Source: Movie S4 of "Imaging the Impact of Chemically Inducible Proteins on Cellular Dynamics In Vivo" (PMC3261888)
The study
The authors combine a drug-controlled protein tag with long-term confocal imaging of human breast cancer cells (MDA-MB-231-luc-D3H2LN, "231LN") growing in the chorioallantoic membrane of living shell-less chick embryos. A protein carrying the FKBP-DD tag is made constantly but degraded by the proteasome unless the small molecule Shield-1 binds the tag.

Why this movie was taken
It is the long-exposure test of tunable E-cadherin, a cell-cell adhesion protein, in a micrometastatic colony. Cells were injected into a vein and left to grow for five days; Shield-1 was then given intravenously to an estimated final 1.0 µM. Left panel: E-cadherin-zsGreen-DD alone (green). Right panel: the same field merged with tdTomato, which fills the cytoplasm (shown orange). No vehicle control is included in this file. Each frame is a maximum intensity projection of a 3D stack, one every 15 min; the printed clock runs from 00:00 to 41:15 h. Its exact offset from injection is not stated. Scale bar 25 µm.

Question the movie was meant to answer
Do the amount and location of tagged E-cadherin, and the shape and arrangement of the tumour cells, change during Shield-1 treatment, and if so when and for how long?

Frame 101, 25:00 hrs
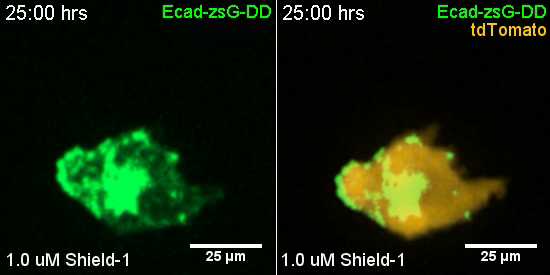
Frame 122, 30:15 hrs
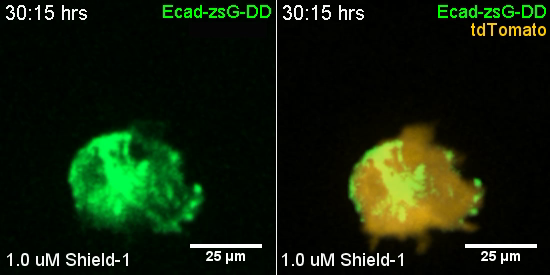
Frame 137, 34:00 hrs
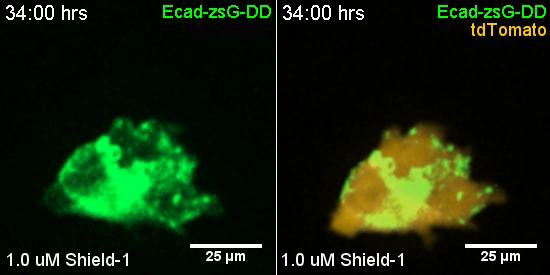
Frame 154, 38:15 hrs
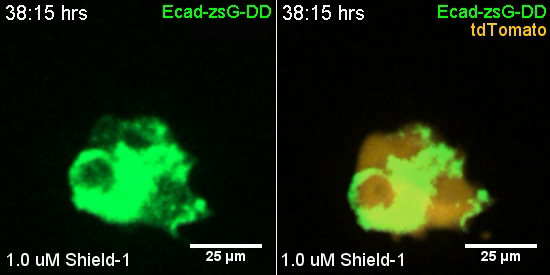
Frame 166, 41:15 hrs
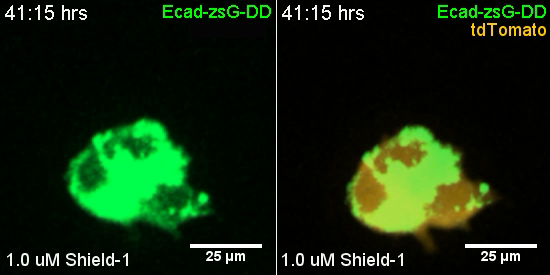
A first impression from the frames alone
The second E-cadherin rise changes texture from discrete clusters to a broad haze, and starts in one part of the colony. Seen: through about 28:15 tagged E-cadherin is mostly rims, puncta and one central band or patch. From about 29:15-30:15 a smooth haze fills the lower part of the flank cell around its dark centre. It brightens through 31:45-36:30 and becomes a saturated mass, while the side-lobe region stays sparse and punctate to the end. The notes treat the second rise as a colony total and leave its cause open. Inference: the rise may come mainly from one or two cells and enter a new compartment, such as ER/Golgi, packed endosomes, or protein escaping saturated proteasomal degradation, and not only junctions. Uneven Shield-1 delivery would not by itself explain so sharp a difference between touching cells. Alternatives: cell-to-cell differences in transgene expression, a broad surface sheet seen face-on, thicker cells in projection, or display saturation blurring clusters together.

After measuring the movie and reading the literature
Late E-cadherin fills parts of one colony
In one drug-treated tumour colony the tagged adhesion protein builds up late around a dark, nucleus-sized hole in one cell and in the region beside it, while a touching lobe stays dimmer and spotty, but camera saturation hides the detail and the cause was not tested.

The tests that would settle this (surface versus internal label, organelle markers, unsaturated stacks, a second colony at this dose) cannot be run from the files. What follows rests on one colony and one tracked cell.

From about 28 h the lower part of the left flank cell carries a glow around a dark, nucleus-sized hole. Two of four sampled regions go on to fill: the flank near 34:00 and the right-middle near 38:00. The upper region brightens last, without sustained clipping, and the lower right lobe stays spotty. The hole never brightens. Thickness is not the cause: tdTomato is flat or falling while green per tdTomato rises about twofold in the flank and threefold right-middle. Background is steady and no frames repeat.

Several measurements cut against a sharp switch. Tracked to the nucleus, flank brightness barely changes around 29-31 h (158 to 171, p=0.14), and it had been 170 at 25 h. The texture does smooth before clipping (0.094 to 0.075), but partly returns (0.086) an hour later. The lobe is not static: its interior gains about 40%. The flank fills first, yet its measurable share of the colony's rise is the smallest, because it is clipped. After 34 h, clipping makes texture unreadable; the Methods say signal saturates after 12 h. The best unclipped support outside the flank is right-middle, where texture falls from 0.170 to 0.121 while brightness rises.

The likeliest reading, at about 55%, is an internal store around the nucleus of the flank cell, probably with a neighbour following. That it is internal is inferred; a contact face beside the nucleus could look alike. Organelle, saturated degradation and cause are untested. The paper prints a similar perinuclear store, with antibody overlap, at the same dose in culture (Fig 4A), and unequal induction between touching cells is visible in Movie S3.

None of five other movies shows the bright late fill, but none samples this dose and time. A milder diffuse rise appears at 0.5 uM (0.36 to 0.48 in S6), so haze itself is not unique. Figure 7A prints the late frames without comment. Perinuclear accumulation of DD-tagged or over-expressed proteins is known. What remains new is a regional order in one colony, and an open oddity: the separate drug reporter is falling by 21 h (Fig 6D), while this colony's total climbs after about 31 h. That needs raw stacks and replication.

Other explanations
1. Clipping merges clusters (sole cause about 15%; a contributor after 34 h). For: Methods admit saturation after 12 h. Against: flank and right-middle smooth before clipping, though the flank effect is small and not monotonic.
2. Surface sheet or contact face seen in projection, or rearrangement (about 25%). For: the central band looks like a junction; there is a rearrangement at f153-154. Against: a sheet over the cell should cover the dark centre; one beside it is not excluded.
3. Thicker cells (<5%): tdTomato is flat or falling.
4. Uneven Shield-1 delivery (<5%): touching regions differ; delivery was not measured.
5. Cell-to-cell expression, cell cycle or degradation differences: compatible with the best explanation and probably the reason for the regional pattern; untested. The lobe area held bright clusters at 9:45-21:00 (95th percentile 211-253), but cell identity there was not tracked.

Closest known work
Nearest opened: PMC3261888 (source). Same construct and dose, with a perinuclear E-cadherin pool at 24 h in culture (Fig 4A) and the late frames printed (Fig 7A). Left as new: only the measured order of filling among regions of one colony.
PMC3440426 (opened passages): DD fusions targeted to the ER lumen accumulate without Shield-1 and overlap Golgi with it; soluble reporters in HEK293, not E-cadherin.
PMC5144149 (opened passages): over-expressed caveolin-1-GFP forms perinuclear aggresomes that can be mistaken for Golgi; different protein.
PMC4133371 (opened passages): cadherin cytoplasmic-domain constructs drive endogenous E-cadherin inside MDCK cells; different cause.
PMC4890775 (abstract only): N-cadherin precursor accumulates in the ER when p120 is lost.
Seven searches found no report of this late regional fill.

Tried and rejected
Colony-wide texture switch: rejected by the opening-based fraction. Sharp flank jump in amount at 29 h: not supported once the area follows the nucleus. Flank as main source of the rise: not supported (1.18x floor versus 2.25x right-middle). 'Lobe does not change': rejected, it rises about 40%. Gain change, repeated frames, thickening: tested and not found. Panel registration for tdTomato ratios needed shifts up to 12 px with overlap scores mostly 0.4-0.6, so ratios are approximate. An earlier draft said eight searches; it was seven.

